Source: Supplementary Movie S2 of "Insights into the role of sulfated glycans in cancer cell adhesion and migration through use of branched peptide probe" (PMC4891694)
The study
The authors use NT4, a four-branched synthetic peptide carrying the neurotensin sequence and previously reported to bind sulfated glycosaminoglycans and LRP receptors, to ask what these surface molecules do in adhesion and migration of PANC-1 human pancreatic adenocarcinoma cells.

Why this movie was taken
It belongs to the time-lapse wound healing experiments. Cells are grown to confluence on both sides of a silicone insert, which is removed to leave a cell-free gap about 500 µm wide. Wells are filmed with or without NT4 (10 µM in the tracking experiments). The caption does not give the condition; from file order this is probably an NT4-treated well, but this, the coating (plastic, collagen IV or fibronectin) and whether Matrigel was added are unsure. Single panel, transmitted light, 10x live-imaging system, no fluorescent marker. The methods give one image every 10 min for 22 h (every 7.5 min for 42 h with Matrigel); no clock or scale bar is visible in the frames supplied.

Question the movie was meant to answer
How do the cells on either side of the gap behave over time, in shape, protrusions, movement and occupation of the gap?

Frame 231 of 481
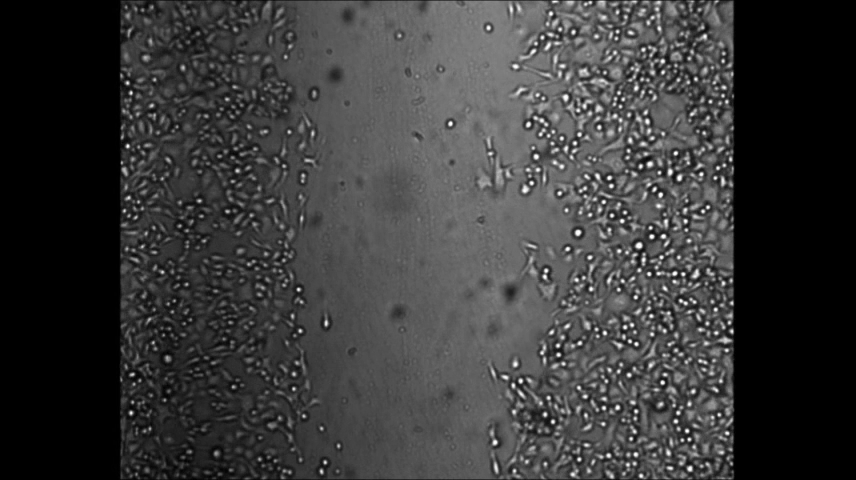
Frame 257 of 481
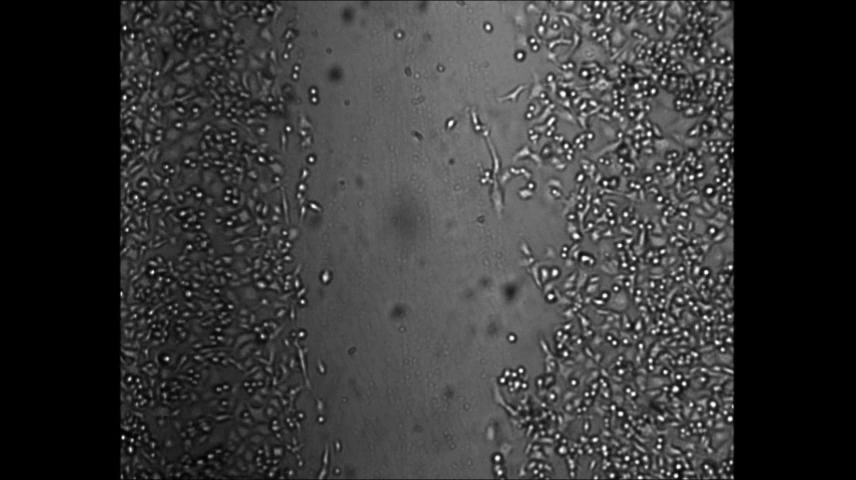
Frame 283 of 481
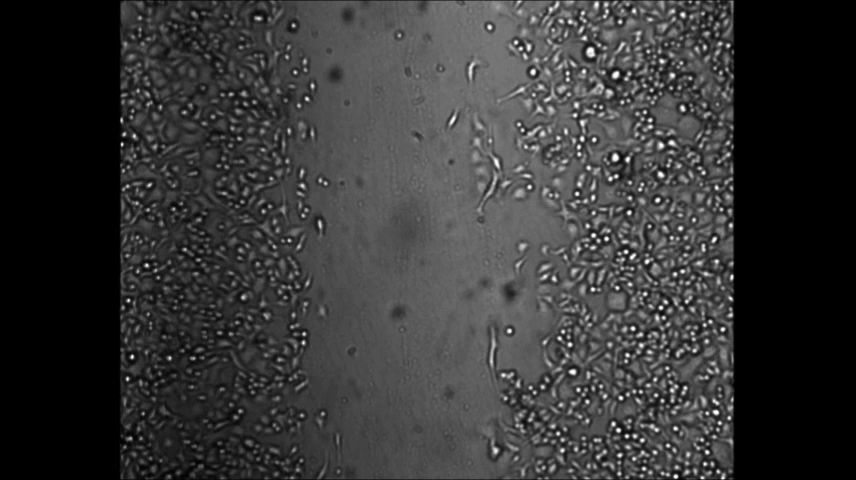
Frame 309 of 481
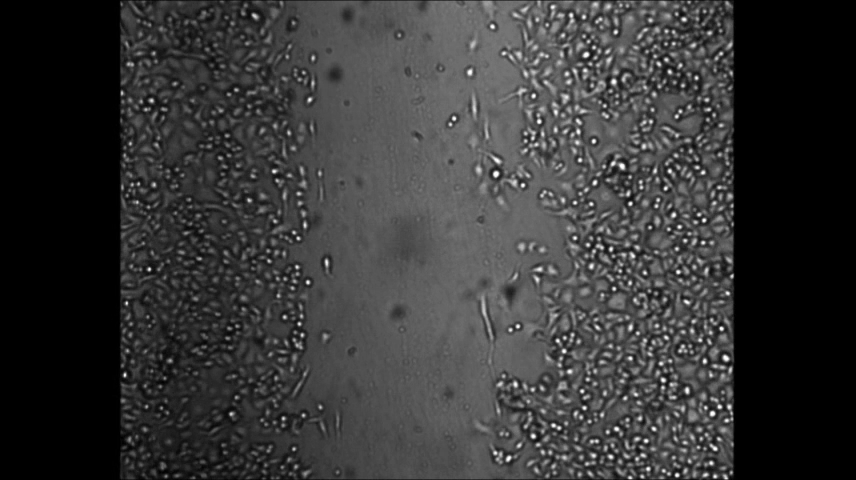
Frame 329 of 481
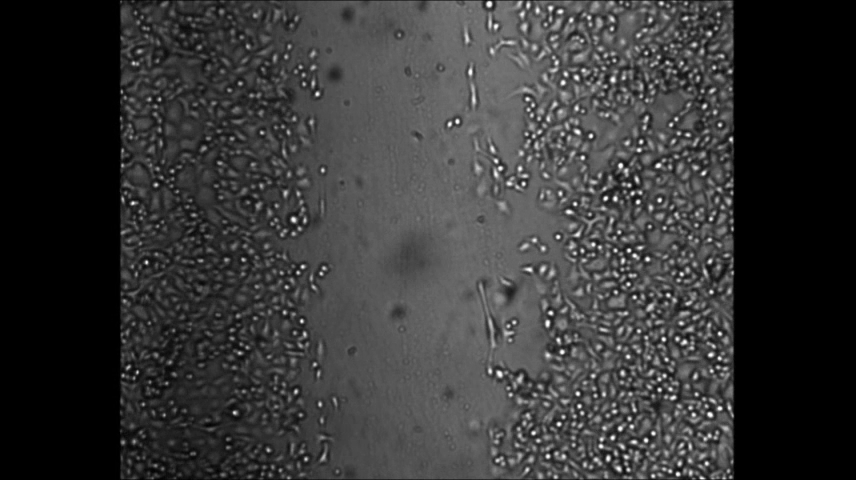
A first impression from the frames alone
Cells turn their long axis and travel along the gap even without touching neighbours. Seen: the forward group becomes a strand along the gap (244-271), released cells run along it, an oval cell on the opposite side travels up, pauses, reverses and keeps to the edge line (201-309), and a cell that steps into open gap elongates parallel to it (461-475). Established: in gap assays leading cells usually point into free space. Inference: a cue along the gap, such as substrate texture, or loss of the cue that normally orients cells outward, for example if sulfated glycans are occupied, could redirect motility that is otherwise intact. The earlier summary noted the alignment. The added point is that reversal along the same line implies an axis cue without a direction, which a chemical gradient across the gap would not give.

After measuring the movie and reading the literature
Front cells line up along the gap
In one peptide-treated well, cells at and just beyond the edges of a slowly closing gap came to lie along the gap and two were seen to travel up and down it, but cells in the one untreated well, which closed, also aligned with their gap, so the peptide is not needed for the alignment.

What this cannot decide comes first. There is one well with NT4 and one without, no proven smooth surface, and no control gap that stays open as long. The cause of the alignment is untested.

Cells at the edge of a gap are expected to point and crawl outward. In the NT4 well (S2) many instead come to lie along the gap. The file holds about 46 distinct images and debris moves only about 3 px. Elongated cells near the gap begin with no shared direction (S=0.08, n=469) and end aligned (S=0.35, n=991, axis 1.4 deg). Of isolated detections, about 2 of 15 lie within 30 deg of the gap axis early and 35 of 43 late (the same cells recur). Cells inside the sheet do not share this. Two of two ovals followed by hand travel up the left margin and reverse; one then rounds and appears to divide. One cell enters the gap pointing outward, then becomes a spindle along it. In the population, travel along the gap exceeds travel across it only modestly.

The untreated well (S1), which closes, aligns too: lead cells lie at about 11-12 deg where the gap lies at 14-15 deg, with long isolated spindles. Very-edge alignment is similar in images 10-30. So NT4 is not required. In the two Matrigel movies alignment is weak and does not grow, and with NT4 late protrusions point into the gap.

An axial cue is likely: the margin, or the faint streaks seen in both gaps. The mean streak angles (8 and 18-20 deg) fit the cells less well than the margins do, which leans against texture, though the streak angles are rough.

NT4 might strengthen the effect. Isolated cells are less aligned in S1 (about 32 of 61 and 28 of 50), and one tracking method gives more along-gap motion in S2 at images 15-30 (1.95 against 1.14). Against this, the other method gives the reverse (1.19 against 1.51), as does the first method later (1.29 against 1.58). The gap of S2 also stays open longer. Fig 7 NT4 tracks show no evident axis.

The reversal argument is weak: two cells, and a gradient across the gap would not forbid sideways wandering.

The paper reports lost direction and 'random circular' movement; Fig 6A shows NT4 cells lying along the margins without comment. PMC11750806 repeats the loss of directionality. What is left as new is a modest count of alignment in this pair of wells.

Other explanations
1. NT4 removes or weakens the outward cue, leaving an axial cue that is also in control (about 20%). For: isolated-cell alignment and wide-gate motion at images 15-30; loss of direction in the paper. Against: control aligns; short-gate tracks rank the other way (S1 1.51 [1.31,1.75], S2 1.19, images 15-30); in images 30-45 the wide gate does too (S1 1.58, 48 steps; S2 1.29); in NT4 Matrigel S4 late protruding cells point into the gap (by eye). One well each.

2. Cells glide on the border of a mid-gap strip they avoid (about 10%). For: beaded residue in the middle of the gap. Against: free area falls without a plateau; one cell steps into the strip.

3. Passive flow for the two gliding ovals (about 5%). For: both rise and reverse at about the same time. Against: other isolated cells at those steps are near still or differ.

4. Measurement bias or drift (about 5%). Selecting objects near the free margin could favour cells lying along it. Against: the same measure is about 0.1 or less in early images.

On the reader's argument from reversal: two cells, one of which soon rounds and appears to divide; a gradient across the gap would not forbid sideways wandering. Weak. A chemical gradient was not tested.

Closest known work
Nearest opened: PMC4891694 (source): same movies and loss of directed advance with NT4; it calls the movement random/circular and does not describe an axis in the passages read.
PMC11750806 (opened, passages): NT4 lowers PANC-1 gap closure and affects directionality; no along-gap alignment in the passages returned.
Not opened, abstract openings only: PMC3194834 (Cx43-deficient fibroblasts lose polarized shape and direction in wound assays); PMC7017285 (fibroblast orientation at the border of adhesive and nonadhesive surface); PMC5484713 and PMC4647116 (cancer cell motility or cell alignment on grooved substrates); PMC4309897 (edge tension at epithelial gaps).
Left as new: only a count of along-gap alignment in this NT4/control pair. That cells follow grooves and margins is established knowledge, not tested here.

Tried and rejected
Two cells mistaken for one reversing cell: a wider crop shows one cell that reverses. Stage drift: about 3 px. Camera-axis artefact: S1 lead cells follow 11-12 deg, not vertical. Separating margin from streaks: mean angles lean to the margin, but they differ by only about 4-8 deg and streak tilt has no error bar. Treatment difference in motion: dropped, since two gates and different time windows give opposite rankings. Matrigel orientation is rough because the images are radially blurred.

